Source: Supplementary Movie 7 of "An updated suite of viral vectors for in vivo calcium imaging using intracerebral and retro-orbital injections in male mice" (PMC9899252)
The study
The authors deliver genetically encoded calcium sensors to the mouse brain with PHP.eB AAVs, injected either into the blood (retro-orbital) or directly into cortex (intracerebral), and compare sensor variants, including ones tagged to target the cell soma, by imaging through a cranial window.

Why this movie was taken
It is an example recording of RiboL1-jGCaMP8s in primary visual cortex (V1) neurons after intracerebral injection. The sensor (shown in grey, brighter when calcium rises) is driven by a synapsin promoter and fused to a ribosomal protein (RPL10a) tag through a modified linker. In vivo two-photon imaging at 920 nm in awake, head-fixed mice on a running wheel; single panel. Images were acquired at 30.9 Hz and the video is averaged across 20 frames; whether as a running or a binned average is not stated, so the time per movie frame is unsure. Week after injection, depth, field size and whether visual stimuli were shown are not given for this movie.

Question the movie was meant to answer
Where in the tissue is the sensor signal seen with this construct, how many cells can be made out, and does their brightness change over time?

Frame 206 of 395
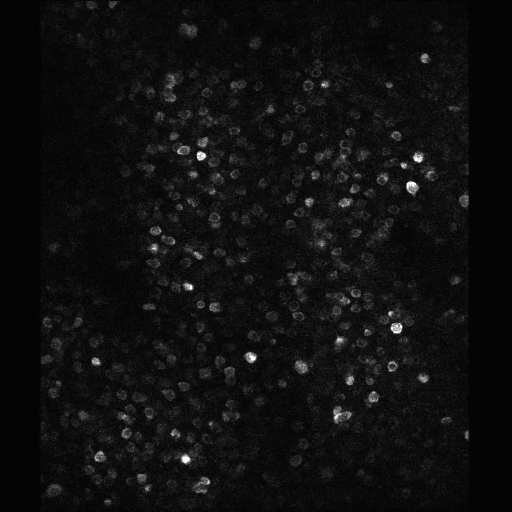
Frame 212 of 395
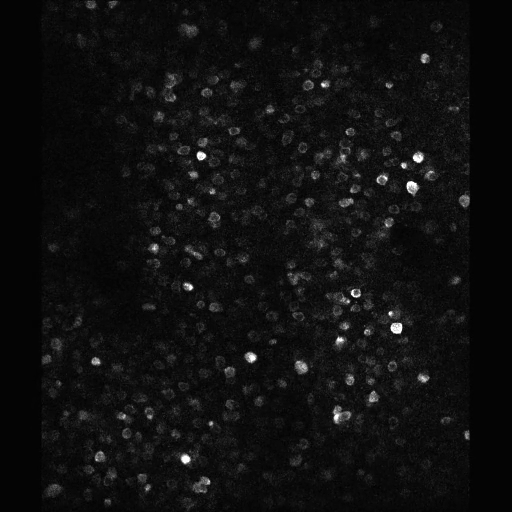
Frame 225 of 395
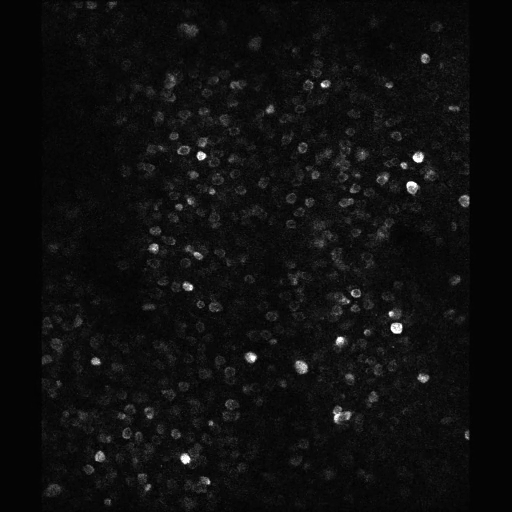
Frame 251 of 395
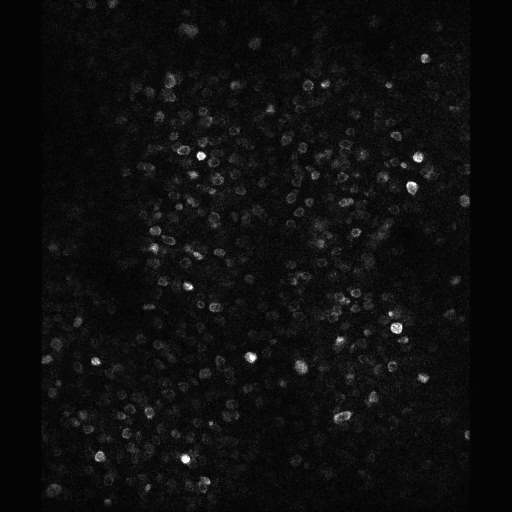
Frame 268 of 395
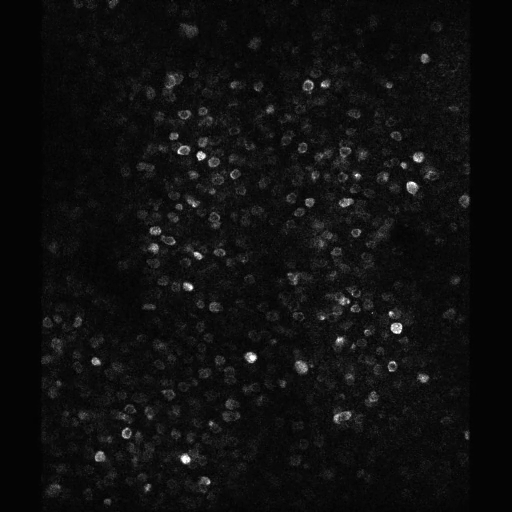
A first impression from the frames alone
The brightest cells gain signal in the displaced state, which a random depth shift does not predict. These somata were picked out as brightest at the starting depth, so moving the plane away should on average dim them. The notes instead measure average gains of 50-60% in both strong episodes. A tilt that centres many of them is possible but needs a coincidence. Alternatives are a real rise in calcium with arousal or running, less absorption by overlying blood vessels, or a change in excitation or collection efficiency. The mixed gains and losses elsewhere still favour movement, so both may act.

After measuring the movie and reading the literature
Bright cells brighten together, probably real calcium activity
In two stretches of the movie 16 of the 20 brightest neurons brighten while the tissue is pushed sideways, most strongly on the right; because most of the right-side ones also brighten together when no sideways shift is seen, shared activity is more likely than focus, but depth movement could not be tested.

What could not be tested: this is one plane with no red marker, depth stack, running or stimulus record. Cause is therefore inferred.

What is seen: of the 20 brightest cells, 16 gain more than 10% in both strong episodes after local background is removed. On the right it is 10 of 10 and 9 of 10 (median about +60%), on the left 7 of 9 (about +20%). Dimmer cells on the right are mixed but mostly rise (69 and 65 of 109 up, 26 and 32 down); dimmer cells on the left mostly fall. The first reader's observation stands, but 50-60% fits only the right-side bright cells, and on the right brightness does not predict gain.

Does movement explain it? The exported movie was registered, yet its black border still records sideways motion. Eight of the 10 right-side bright cells also brighten at all three of frames 36, 99 and 156, when that border hardly moves, and seven of those eight gain in both episodes. When the border moves at frames 127-136, none of the ten rises by 10%. At frames 248-256, with the border well out, the median gain is only 15%, though six of ten rise. Small-event size predicts later gain (rho 0.73, 0.54 in the 20; 0.37, 0.36 in 308 cells). The cells keep their shape, and neighbours differ as much as distant cells. These favour shared activity.

What speaks against it: the right-side background also rises about 22%. With background and blur left free, unsaturated right-side cells gain only 7-10%. Shape fit falls slightly everywhere and blur rises slightly, so some movement is real. Outside the bright cells the link is weak: 27 of 63 right-side gainers rise in all three small events. A pure depth move remains possible.

The first three bright-right peaks predict three later ones at a 60-frame spacing (p 0.01), but only 6 of 15 detected peaks are on that grid and the rhythm is not significant field-wide. The paper used regular gratings and Fig. S5B plots this construct responding to them; whether Movie 7 had them is unknown. Running-related gain in V1 is well known (PMC5030095); running-related optical signals in GFP cells average about 1% (PMC12119086).

Four of four other movies show no matching pattern, but none uses this construct.

Verdict: the doubt that a random depth shift is enough is partly supported. Calcium activity is the likelier main cause for the right-side bright cells (75%), and that is ordinary V1 physiology.

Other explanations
- Depth shift or tilt as main cause: 15-20%. For: left-right split, simultaneous border motion, shape-fit loss, left dim cells falling (62 and 71 of 135). Against: points 1-3; neighbours <25 px apart differ as much in log gain (0.48) as distant cells (0.45).
- Optical change (vessels, excitation, collection): about 5-8%. For: right background +21-23%; GFP-only cells show apparent running signals (PMC12119086). Against: those are about 1% on average; neighbours differ; 26 and 32 of 109 right cells fall.
- Bright cells as a special class (interneuron or over-expressing): 15%, can coexist with the calcium account. For: left bright cells gain (7/9) while most left dim cells do not (47/135); the top 20 correlate before displacement (0.33, null 99.9% limit 0.06; ranks 21-40 0.02). Against: no brightness dependence on the right; three of 20 fall in episode 2; better signal-to-noise alone could favour them; no cell marker.
- Selection or regression to the mean: rejected; it predicts loss.
- Display rescaling, splice: rejected; border stays at grey 4, left cells do not follow.

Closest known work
- Nearest opened: PMC5030095: V1 two-photon; running raises excitatory transients (0.07 to 0.12 mean dF/F in one comparison) and, per its abstract, VIP, SST and PV cells during visual stimulation. Same direction; differs in having running measured and in sensor. Left as new: only the left-right split and the coupling of the brightest cells in one movie.
- PMC9899252 (source, opened): Fig. S5B, same construct and grating responses; no running trace or displacement analysis.
- PMC12119086 (opened): GFP controls; running signal about 1%, gratings negative; says motion artefacts should on average lower fluorescence, the first reader's argument.
- PMC7318612 (abstract only): depth correction from a two-colour reference volume, the missing control.
- PMC3661981, PMC11888233 (abstracts only): running changes spatial integration; running-modulated cells are spatially organised.

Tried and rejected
Residual registration; display shift or splice; saturation as cause; selection effect with four baseline windows; smooth optical field by neighbour comparison; defocus as main cause, with a synthetic control that detects 0.5 px blur but not 0.3 px; field-wide rhythm, not significant; time base from noise correlation, inconclusive. My first draft said that brightness does not matter; after background subtraction that holds on the right only, and the draft was changed.

